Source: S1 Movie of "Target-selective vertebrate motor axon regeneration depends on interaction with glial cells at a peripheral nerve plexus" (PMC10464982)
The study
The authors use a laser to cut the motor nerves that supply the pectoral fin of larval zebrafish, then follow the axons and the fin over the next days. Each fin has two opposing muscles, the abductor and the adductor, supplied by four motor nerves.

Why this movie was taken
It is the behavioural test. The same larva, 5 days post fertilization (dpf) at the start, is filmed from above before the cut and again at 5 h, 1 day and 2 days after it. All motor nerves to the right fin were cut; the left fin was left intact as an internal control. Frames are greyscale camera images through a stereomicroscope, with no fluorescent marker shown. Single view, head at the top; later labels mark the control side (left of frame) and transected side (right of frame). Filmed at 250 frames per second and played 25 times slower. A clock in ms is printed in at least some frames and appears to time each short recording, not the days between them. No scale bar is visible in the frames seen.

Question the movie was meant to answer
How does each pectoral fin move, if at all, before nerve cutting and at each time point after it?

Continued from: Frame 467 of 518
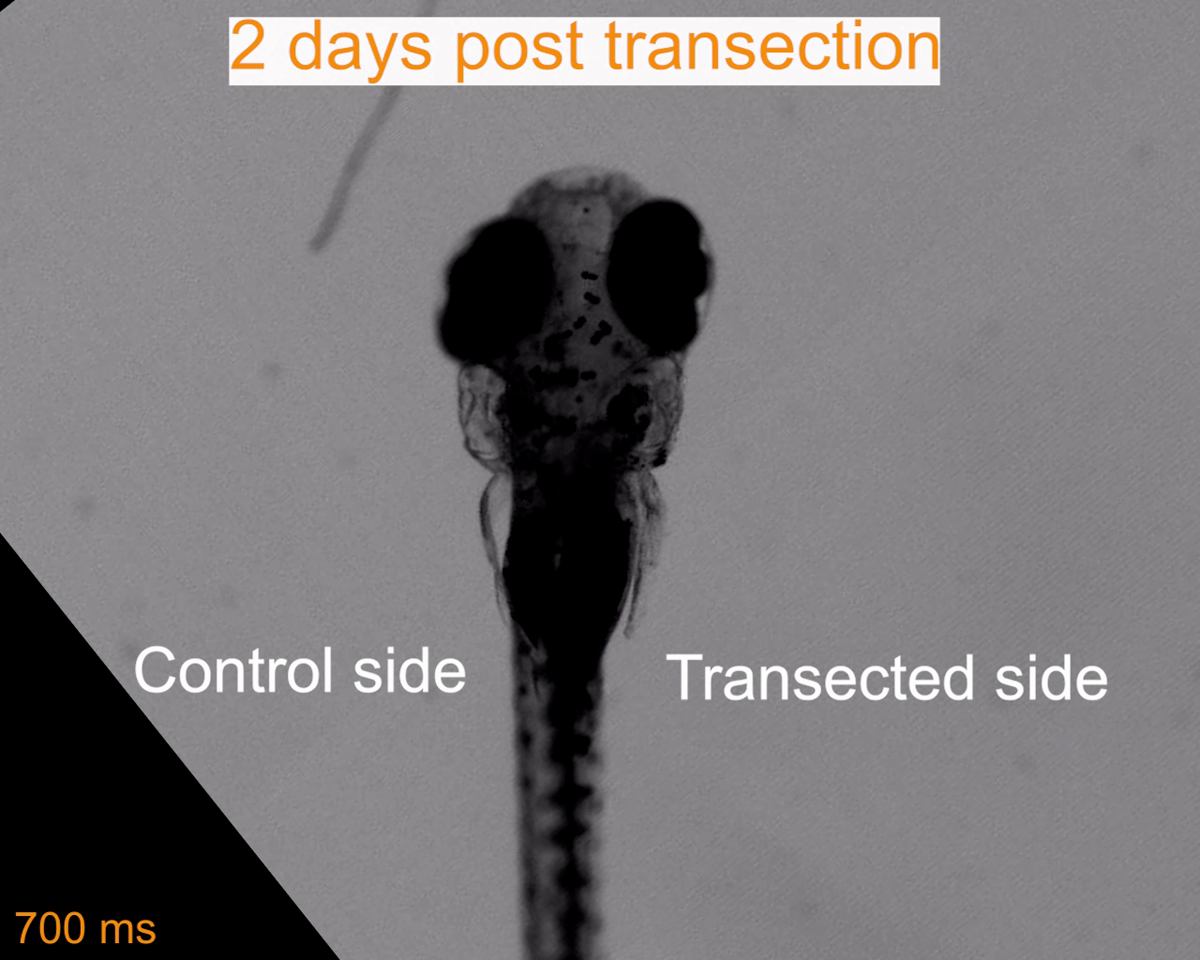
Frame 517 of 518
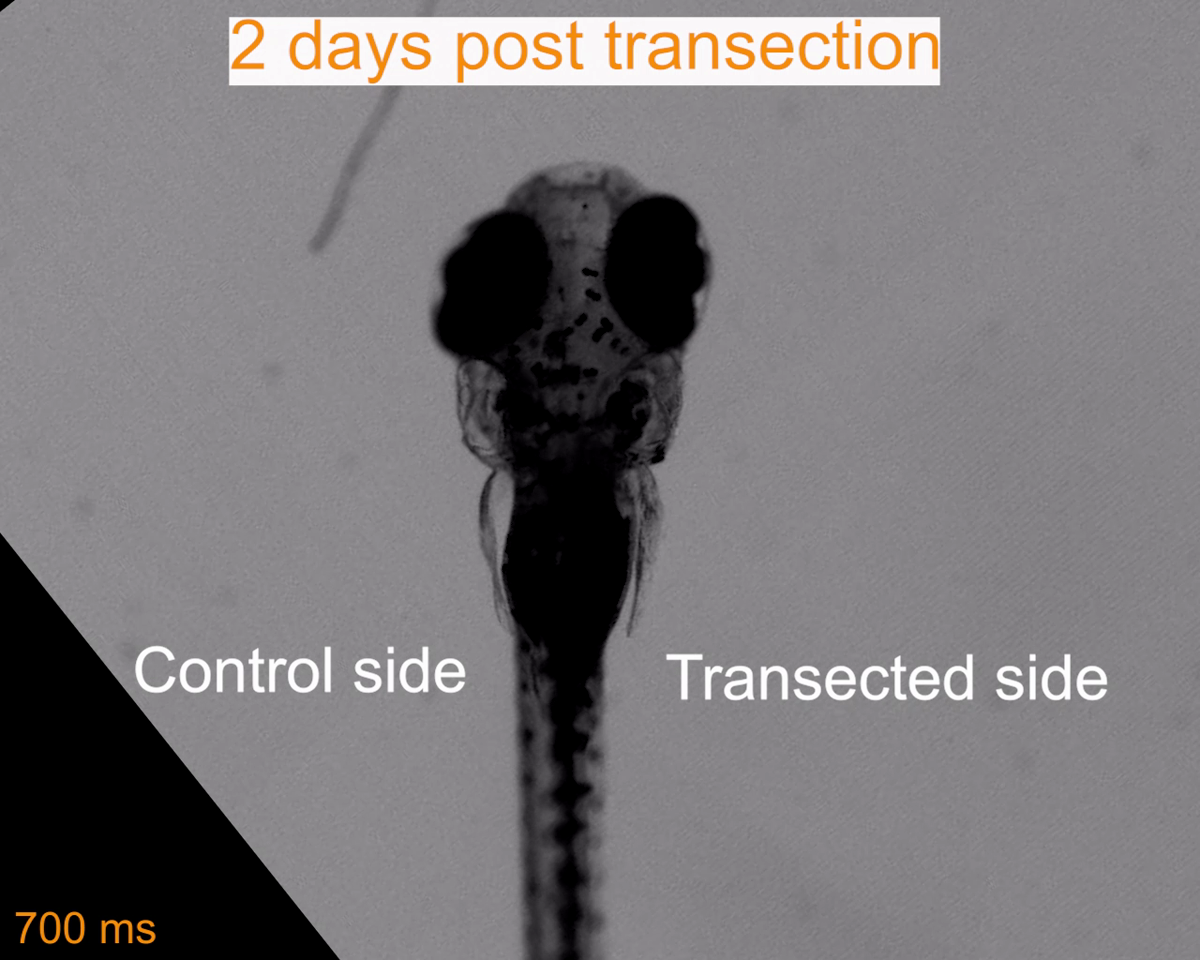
The larva's fin circuit recovers briefly and produces one more alternating pair of strokes before both fins settle against the trunk. The left blade bows slightly and relaxes; meanwhile the transected right fin bows, then swings out with its tip trailing. As it returns, the left bows away and opens about 16 ms behind it, at 4 ms per camera image, then folds in turn. This crossing of a returning right fin with an opening left fin matches the exchange before the cut, and the right now folds fully while the left is still out, unlike the overlap early in this bout.

Rebuilt synapses on the right abductor probably pass on each command in its proper phase. Adductor recovery is likely but unproven, since recoil and drag could still close the fin. The right stroke opens to about 25 degrees, against about 45 at its widest, but the uncut left stroke is also smaller than its earlier ones. Fading central drive on both sides therefore explains the weakness better than poor reinnervation.

In this larva, alternating beats became one-sided at 5 hours and 1 day, and both fins beat again by 2 days. That fits functional reinnervation, although no axons are visible here.

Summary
Each pectoral fin is moved by an abductor that opens it and an adductor that closes it. Hindbrain and spinal circuits command both through motor nerves that release acetylcholine. At 5 dpf, before the cut, the larva alternated its fins, one opening as the other closed, with a nearly still trunk. At 5 h after the right nerves were cut, the left fin kept beating while the right stayed folded. Beats before and after the cut lasted about 40 to 48 ms, if each camera image is 4 ms and fills two movie frames; the printed clip durations would double this. Central drive was therefore active but apparently not reaching the right muscles. The same one-sided pattern persisted at 1 day. At 2 days the right fin again swung out as widely as before the cut. Early in that bout it closed only partway while the left opened, so the fins overlapped. It then folded fully, and after a faint pair of movements both fins made a smaller alternating pair before settling. Regrown motor axons probably rebuilt working synapses between 1 and 2 days, but this movie shows no axons.

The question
For this larva, the movie answers clearly whether each fin moves, and partly how well. Before cutting, both fins beat alternately (frames 57–103). At 5 h only the left beats; the right stays folded and shifts only with the body (frames 123–205). At 1 day only the left beats, its strokes shrinking before a pause (frames 227–323). At 2 days both beat: two right openings overlap with the left fin's second stroke by frame 405, and a cleaner alternating pair follows by frame 503. The drawn cards, such as frame 325, are not evidence. The short bouts cannot establish full strength, adductor recovery, the exact recovery time or variation among larvae.

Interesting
1. The left fin kept beating while the right was still, so its rhythm does not need movement of the opposite fin. I am fairly confident for this larva. Whether the beat changes subtly could be tested by comparing frequency and amplitude across many bouts, and by recording right motor neurons during paralysis.

2. The paralysed right fin rested folded, suggesting that passive tissue holds it there. A closing stroke may therefore overstate adductor recovery, and the incomplete closure early in the 2-day bout could mean that adductor drive lags. Intact larvae also often open both fins together as a bout begins (PMC4097112), so I am unsure. Calcium imaging of both muscles, or cutting adductor nerves alone, would separate contraction from recoil.

3. At 2 days the later right strokes were small, but the uncut left fin's were too, so fading central drive explains them better than poor reinnervation. I am moderately sure. Fin regrowth may also run ahead of function: in other larvae of this study axons branch over both muscles by about 25 h, yet this fin was still at 1 day. Imaging axons and synapses in a larva whose fin angles are tracked would test both ideas.

